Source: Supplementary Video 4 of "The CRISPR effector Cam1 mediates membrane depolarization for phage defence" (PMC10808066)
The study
The authors put a type III-A CRISPR-Cas system carrying Cam1 from Nitrosococcus halophilus (NhCam1) into Staphylococcus aureus and test what this effector does to the host cell and during phage infection.

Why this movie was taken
It is one of a set following individual S. aureus RN4220 cells after infection. These cells carry pCRISPR(NhCam1-spc14), with both NhCam1 and nuclease-active Cas10; spacer spc14 targets an early-expressed phage transcript. Other movies use nuclease-dead Cas10, a late target or no targeting spacer. The phage, ΦNM1γ6-GFP, expresses GFP early in infection, so green reports phage gene expression in a cell. Single panel, phase contrast (grey) plus GFP channel. Cells sit in a CellASIC microfluidic plate at 37 °C; the fixed round and square objects are not identified by the paper. Medium (BHI) flows for 1 h, then phage (about 10^7 PFU per µl) for 15 min, then BHI. One image every 2 min for 17 h; printed clock 0 to 1020 min. No scale bar is visible in the frames seen.

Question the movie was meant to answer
What happens to individual cells, in GFP signal, growth and integrity, after phage is flowed over them?

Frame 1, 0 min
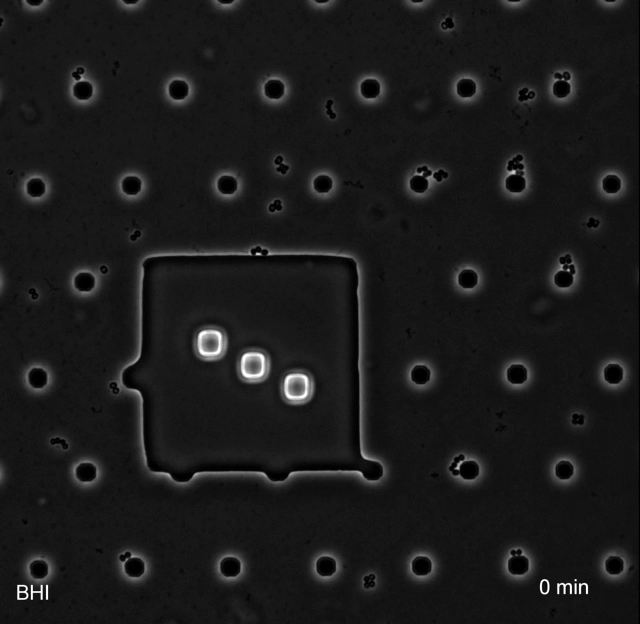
The system is *Staphylococcus aureus* carrying a type III-A CRISPR immune system, about to meet a phage. When the Cas10 complex's guide RNA pairs with phage transcript, Cas10 is known from other work to do two things: its nuclease domain cuts DNA, and its Palm domain makes cyclic oligoadenylates. These second messengers bind Cam1, a membrane protein reported to depolarise the host membrane when activated, which would probably stall growth and phage replication together. Because spc14 matches an early transcript, both arms should switch on soon after phage DNA enters. The movie asks whether an infected cell then clears the phage and resumes growth, stays arrested, or lyses; GFP made from the phage genome reports how far its gene expression gets.

For now the cells are uninfected and fed with BHI. They sit as scattered groups of about two to ten cocci, the clusters *S. aureus* forms by dividing in successive planes and staying attached. Many rest against the fixed round objects, mostly on the same side, probably lodged there by flow or loading. Most are phase-dark and look intact; a few have pale centres, which could be focus or damage. No GFP is visible, as expected before phage arrives. Growth cannot be judged from one frame.

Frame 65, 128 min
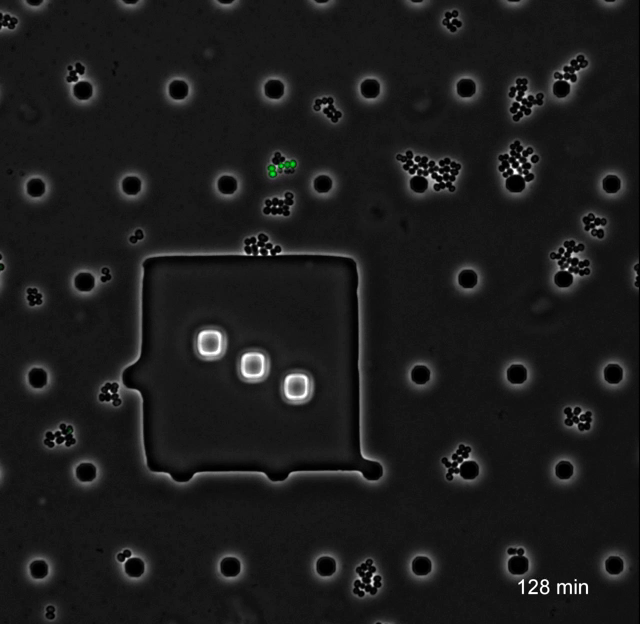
The population grows normally until phage arrives, then nearly stops dividing. Most clusters at least double during the first hour in BHI, including several with pale-centred cells, so those centres were probably a focus effect. After phage delivery, due at 60 to 75 min, clusters add cells up to about 86 min and few afterwards, yet the cells enlarge: the group on the block's upper edge spreads by about a quarter from 86 to 128 min. Division therefore stops before growth in size does. Most cells stay dark and intact, although nearly every cluster shows GFP by this time in the companion movies with nuclease-dead Cas10 or no targeting spacer. Most of these cells have probably met phage and silenced it early, as expected if spc14 activates Cas10 and Cam1; the movie cannot separate the two arms or exclude an effect of the medium switch.

One lineage fails to hold the phage back. Four founder cells become eight, and all eight show GFP from 86 min, bright by 106 min; two dim abruptly at 114 min, and several are faint remnants by 128 min, indicating lysis. The daughters of the founder touching them stay dark. This sharp lineage border suggests an inherited immune defect, such as plasmid or spacer loss, rather than cell-to-cell spread. Two further cells, one in the cluster left of the block and one at the field's left margin, show weak GFP from roughly 104 to 114 min without lysing, so phage genes can be expressed briefly without killing the host.

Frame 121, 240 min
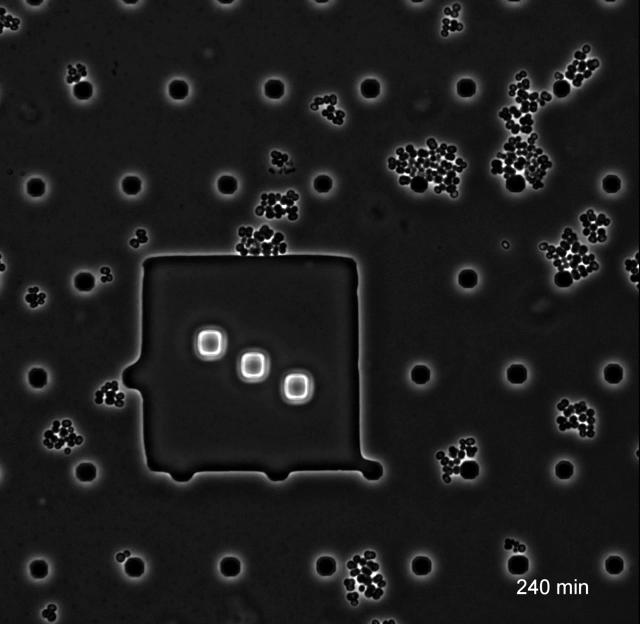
Arrested cells swell first, and many clusters then return to slow division. From 128 to about 166 min few cells are added, but the cells keep enlarging. The group on the block's upper edge covers about 1.8 times its 128 min footprint by 240 min with far fewer new cells than that implies, and in the small group near the left post one cell grows to roughly twice its neighbours' diameter without adding a cell. Septum formation therefore seems blocked more than growth, perhaps because a depolarised membrane organises division poorly; osmotic swelling would look similar. After about 166 min many cells divide, and the largest groups gain perhaps half again as many by 240 min, well below the first-hour rate. Recovering cells have probably cleared phage DNA through Cas10's nuclease, removing the transcripts that sustain Cam1 signalling. In the related Csm6 system, Cas10 nuclease helps arrested staphylococci to resume growth (PMC11708336).

The bright lineage finishes lysing: one bright cell remains at 150 min and none by 154 min, leaving faint debris. The dark daughters of the neighbouring founder stay intact beside it, which agrees with a defect confined to one lineage. The two dim cells, in the cluster left of the block and at the field's left margin, take another course: their GFP fades slowly and is undetectable by 240 min while both stay intact, so they have probably stopped phage expression late. No further cell lights up after the lysis, so any released phage triggers no visible second round; immunity or washing away by flow could explain this.

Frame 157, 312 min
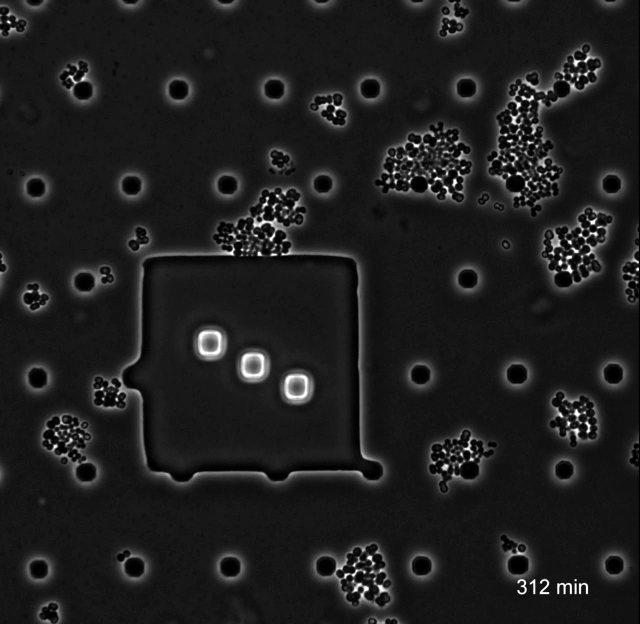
The population is splitting into lineages that have resumed division and lineages that remain stalled. The largest clusters gain perhaps half again as many cells over these 72 min, and neighbouring clusters merge as they expand. Growth looks patchy: groups of small, tightly packed cocci expand fastest at the lower edge of the tall cluster, inside the cluster left of the block and along the square block, while swollen cells beside them change less. Small cells are thus the mark of restored division, and swollen cells of the arrest. This suggests that each cell's recovery time is passed to its daughters, probably depending on when it cleared phage DNA and Cam1 signalling fell. Escape from infection seems a minor route, since almost every cluster shows GFP in companion movies at the same phage dose.

Several pairs and trios do not divide, nor do the swollen survivors beside the lysis debris. They stay intact, fitting lasting Cam1-driven arrest, though phase contrast cannot distinguish dormant from dead cells. An isolated coccus below the large clusters also fails to divide, but it drifted in at about 214 min and may have a different history. No new lysis appears, and there is no clear new GFP, so there is still no sign of renewed phage spread. Two loose pairs settle below the large clusters, probably shed from them or carried in by flow.

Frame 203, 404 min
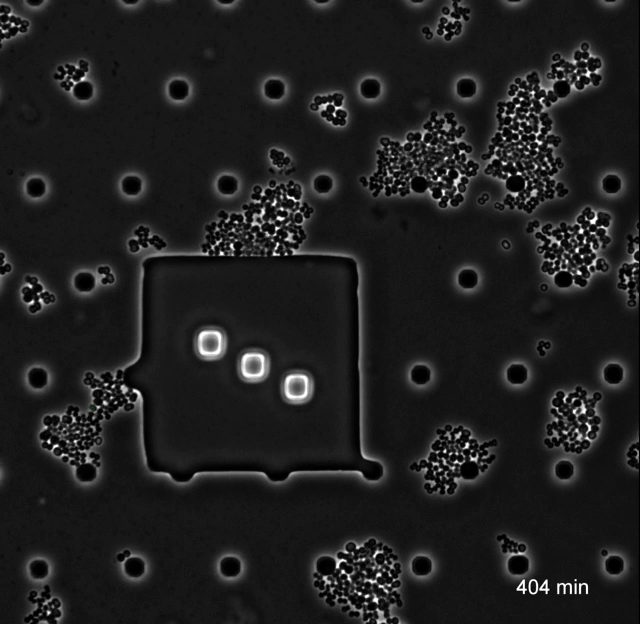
More lineages are leaving arrest, and the recovered ones now dominate growth. The group at the block's upper-left corner, one of the small groups I had counted as stalled, roughly doubles, and the small group near the lower-left edge gains even more. The swollen group near the left post begins to add cells, and among the swollen survivors beside the lysis debris the largest has split into smaller cells by 404 min. Arrest is therefore reversible for some cells after several hours, probably because phage transcripts and cyclic oligoadenylate must fall before Cam1 stops acting, though delayed repair could also explain it. Small cocci pack into expanding patches, clearest at the left side of the broad upper cluster, while larger neighbours change less. The two clusters left of the block grow into each other.

One pale cell where these two clusters meet carries faint GFP from about 350 min. It can be followed back, with fair confidence, to the dim cell of the left cluster that first showed GFP near 104 to 110 min, and it has neither lysed nor obviously divided. Its signal is probably GFP left from that first infection, easier to detect as the cell is pushed out of the crowd, rather than a new infection.

Several pairs and the isolated coccus still do not divide. Small groups appear away from the clusters, probably shed cells carried by flow; the tall cluster loses its lower tail by 404 min. No lysis is evident.

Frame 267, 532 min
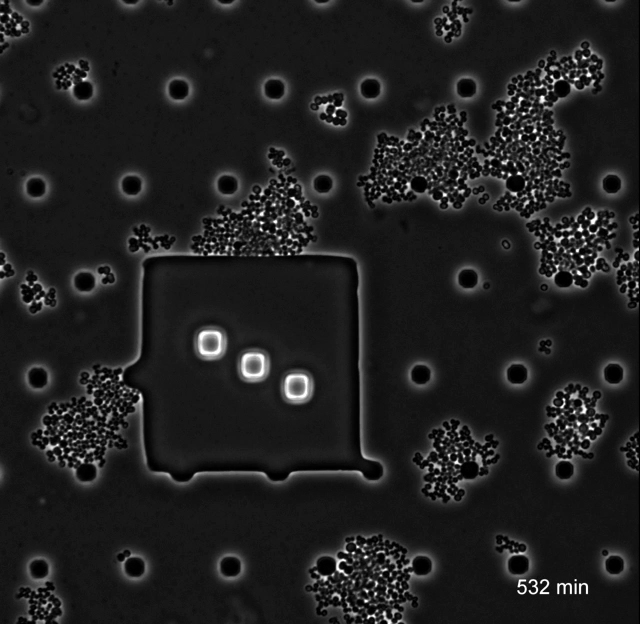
Recovered lineages keep dividing and spread through the clusters, but slowly. The joined clusters left of the block gain most, becoming one broad mass of small, packed cocci. A similar patch thickens around the lower left side of the tall cluster, which comes to touch its broad neighbour, and the bottom cluster reaches the next post. Gains of roughly a fifth to a third in two hours remain far below the first-hour rate. Probably a dividing minority is diluted by arrested cells, although crowding, shedding into the flow or residual Cam1 activity could also contribute.

Recovery is not universal, but it reaches further than the large clusters. The survivors beside the lysis debris now divide slowly: small dark cells stand where one swollen cell had been, while its largest companion stays single. The pair on the lower-left post and the isolated coccus do not divide. They stay intact, so they could be dormant, irreversibly depolarised or dead; the coccus drifted in after the phage pulse, so its stall need not come from infection.

The faint GFP cell at the junction of the left clusters is clearest at about 420 min and is no longer seen by 500 min, without leaving lysis debris. That fits dilution or decay of GFP from the first infection better than a productive new one. No other GFP or lysis is evident, so phage gene expression shows no visible return as the population regrows.

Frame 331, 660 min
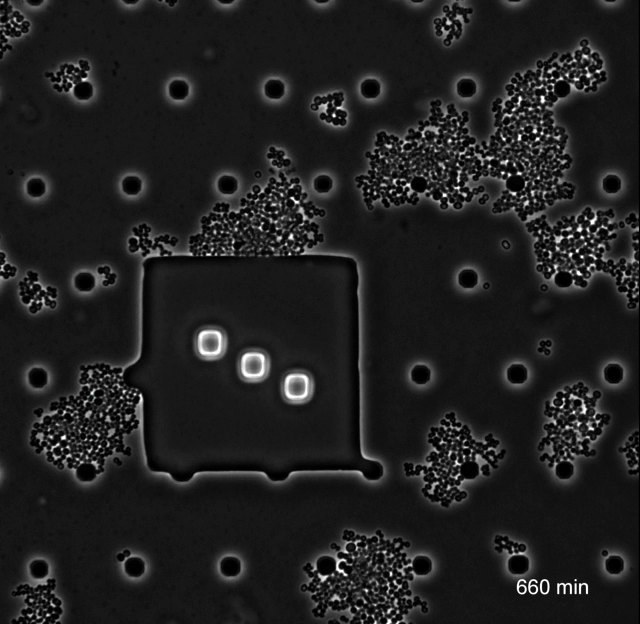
Growth is slowing again across the population, even in lineages that had recovered. The mass left of the block fills in until about 600 min, then hardly expands and opens small internal gaps. Other large clusters add cells mainly at their edges; the broad and tall clusters pack more tightly where they meet, and the group at the right edge joins its neighbour. The smaller, later groups still add cells: the one at the block's upper-left corner grows a new branch toward the block and gains roughly a fifth, and the swollen group near the left post adds several small cells.

The slowdown weakens my suggestion that arrested cells were simply diluting a dividing minority, because growth should then speed up as dividers take over. Crowding probably matters in the large masses, since groups with open space are the ones still gaining. A weaker nutrient supply is also possible, as is residual or renewed Cam1 signalling; shedding could hide some division.

The pair on the lower-left post and the isolated coccus remain intact and undivided. One dim GFP spot is just detectable at 660 min where the left clusters joined, probably the same non-lysing cell seen there earlier, now buried in the mass. With no lysis and no spread to its neighbours, renewed phage replication is an unlikely cause of the slowdown.

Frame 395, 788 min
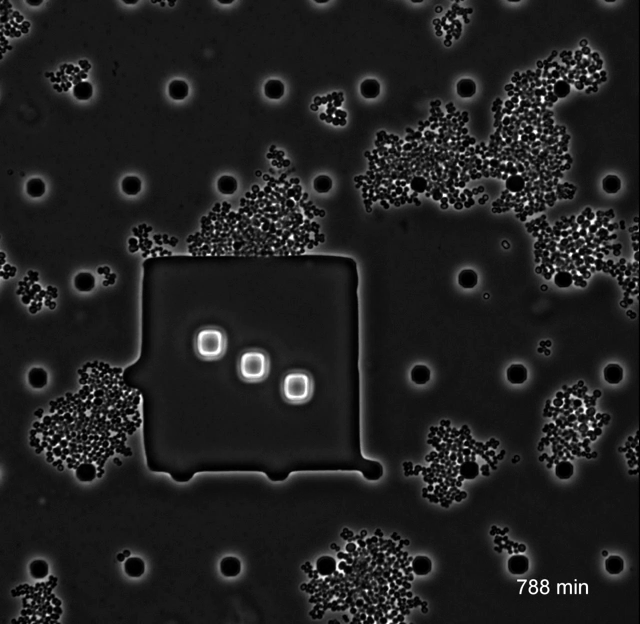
Growth has almost stopped across the population, so recovered lineages now look much like those that never restarted. Cluster footprints rise by only one or two per cent in two hours: the mass left of the block packs slightly tighter, the broad and bottom clusters add at most a few cells at their margins, and the small groups that were still growing add only one or two.

Recovery began at different times in different lineages, yet they slow within the same few hours, and now even groups beside open space stop. That favours a shared limit, such as failing medium flow or nutrient supply in this chamber, over Cam1 signalling set cell by cell. It is not a general limit of such long runs, because in the companion movie with a late-transcript spacer a recovering, GFP-negative lineage spreads strongly over this same period. Residual Cam1 activity, or lasting damage from the first infection, therefore remains possible; phage-free cells in the same chamber would help separate these.

Shedding now has direct support: by 702 min the cluster beyond the block's lower right corner has lost its upper tip, and a clump has appeared by the small group below, probably the same cells. Such losses look too small to explain the slowdown.

The isolated coccus stays undivided. The dim GFP spot in the left mass lasts until about 718 min and then falls below detection; no lysis appears, so the stall is not accompanied by spreading phage expression.

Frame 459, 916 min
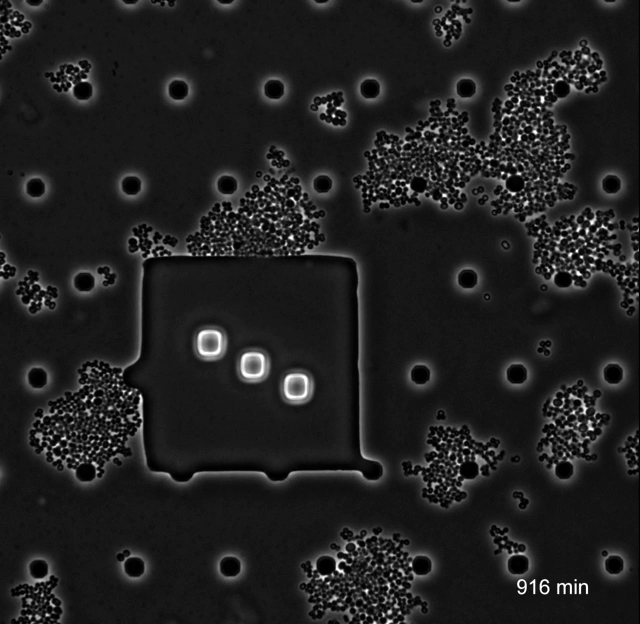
The population has reached a near-standstill, with recovered and never-restarted lineages equally static about 14 h after phage delivery. Group outlines and cell arrangements barely change over these two hours, even beside open space, and the isolated coccus still does not divide. The cells stay phase-dark and intact, with no GFP or clear lysis, so the stall fits a stationary-like state better than renewed infection. Persistent Cam1-driven depolarisation cannot be excluded without a membrane-potential readout.

Cell attachments continue to break. By 810 min the cluster beyond the block's lower right corner loses part of its upper edge, leaving a few cells separated above it; cells also detach at the lower gap between the broad and tall clusters. A short chain settles below the first cluster by 894 min and shifts slightly by 916 min, its origin unclear. Cells arriving this way suggest some fluid still moves, which weakens my idea of a complete flow failure, though nutrients could still be limiting.

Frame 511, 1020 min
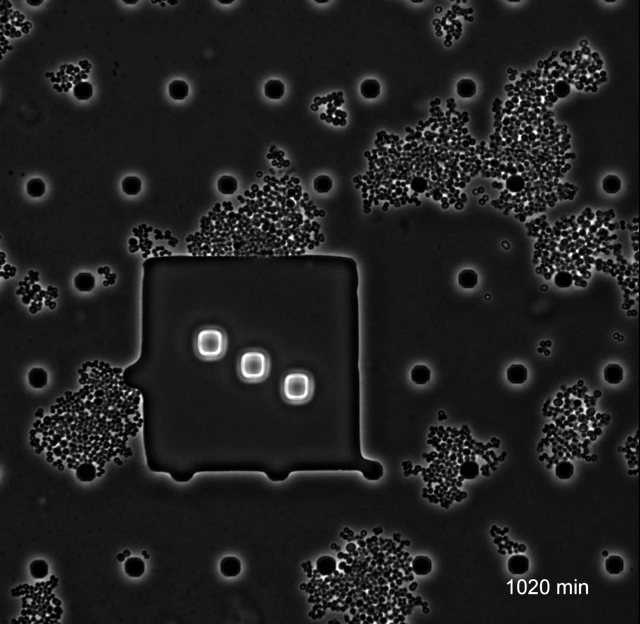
The population ends the movie at a standstill, with cells intact but showing no net division about 16 h after phage delivery. Cell arrangements barely change even at open edges, and the isolated coccus never divides. No GFP or lysis returns, so phage expression stays below detection in the survivors.

Fluid almost certainly still moves: the loose chain and pair below the first cluster drift away by 934 to 950 min, and new pairs lodge on a lower-left post and near the right edge by 1002 min. A full flow failure is therefore unlikely. Local depletion of medium could still impose a shared limit, but in the companion movie with a late-transcript spacer a recovered lineage is still spreading at this age, in a more crowded field. Lingering Cam1 activity or damage from the infection stays open.

Overall, early-transcript targeting accompanies a rapid stop in division, swelling of the arrested cells, one lineage that expresses GFP and lyses, two dim GFP cells that do not lyse, and uneven recovery. Cas10 clearing phage DNA, letting Cam1 signalling fall, probably explains that recovery: with nuclease-dead Cas10 and the same spacer, nearly every cluster shows GFP and none visibly regrows in 17 h. Uninfected cells may contribute, but probably little, given how many cells express GFP in the companion movies. Phage-free cells in the same chamber would test the late stall.

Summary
*S. aureus* uses spc14 to recognise an early phage transcript. In the known pathway, Cas10 then cuts DNA and makes cyclic oligoadenylates, which activate the membrane effector Cam1. This movie shows only growth, integrity and GFP.

Most clusters at least double during the first hour in BHI. After phage delivery, due at 60 to 75 min, they add cells to about 86 min and then few until about 166 min, mostly without GFP, while the undivided cells swell. One lineage of eight cells, from four founders, expresses GFP from 86 min and has lysed by 154 min; the daughters of the adjoining founder stay dark and intact. Two other cells show weak GFP from roughly 104 to 114 min, which fades by 240 min without lysis.

Many lineages then resume slow division as small cocci, some only after 312 min, and build broad masses by 532 min. Others remain swollen and static. Growth slows after about 600 min and is near zero from 788 to 1020 min, without lysis; a faint GFP spot seen at the left clusters' junction at about 350 to 480 and 660 to 718 min is probably one of the two dim cells. Cas10 clearing phage DNA and so ending Cam1 signalling probably explains the recovery.

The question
The movie answers much of this. Most cells show no detectable GFP, stop dividing soon after phage delivery, swell and stay intact. Many lineages later regrow, while others do not (240 and 532 min). One lineage expresses GFP and lyses (86 to 154 min), and two cells express it weakly and survive. No second round of GFP spreads, and the population ends intact but static (788 and 1020 min).

The companion movies help with the cause. At the same phage dose, nearly every cluster shows GFP without a targeting spacer or with nuclease-dead Cas10, so most cells here were probably infected and silenced the phage. With nuclease-dead Cas10 and spc14 no cluster visibly regrows in 17 h, so recovery and strong GFP suppression probably need Cas10 nuclease. Each condition is one field, and phase contrast cannot show whether static cells live. The arrest itself cannot be assigned to Cam1 without a matched movie lacking it.

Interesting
1. Recovery is patchy and seems lineage-based: small, packed cocci expand beside swollen cells that change little. The swelling suggests that arrest stops division before growth in size. Daughters probably inherit a phage-cleared state. I am confident of the pattern and moderately sure of the cause; in the related Csm6 system, Cas10 nuclease helps arrested cells to regrow (PMC11708336). Lineage tracking with labelled phage DNA and a membrane-potential dye would test this.

2. Escape follows descent. All eight progeny of one tetrad express GFP and lyse, and none of the touching neighbour's progeny do, which points to an inherited immune defect such as plasmid or spacer loss. I am confident of the border, less so of the defect. Marking the CRISPR plasmid would test it.

3. Lineages that recovered at different times stall within the same few hours, finally even beside open space, while drifting cells show that some fluid moves. Depleted medium is possible, but a recovered lineage in the late-transcript companion movie is still spreading at 1020 min, so it is not a general limit of such runs. I am confident of the stall and unsure of its cause. Phage-free cells, or fresh medium after 800 min, would test it.

4. Non-dividing cells may have different histories. The pair on the lower-left post fails to divide even before phage, and the isolated coccus drifts in at about 214 min, after the phage pulse, so both are weak evidence for Cam1 arrest. The lone coccus by the left post is stronger: it divides to three by 86 min, then swells and adds only about three or four cells by the end. I am fairly sure of this. Viability dyes and a phage-free control would test it.

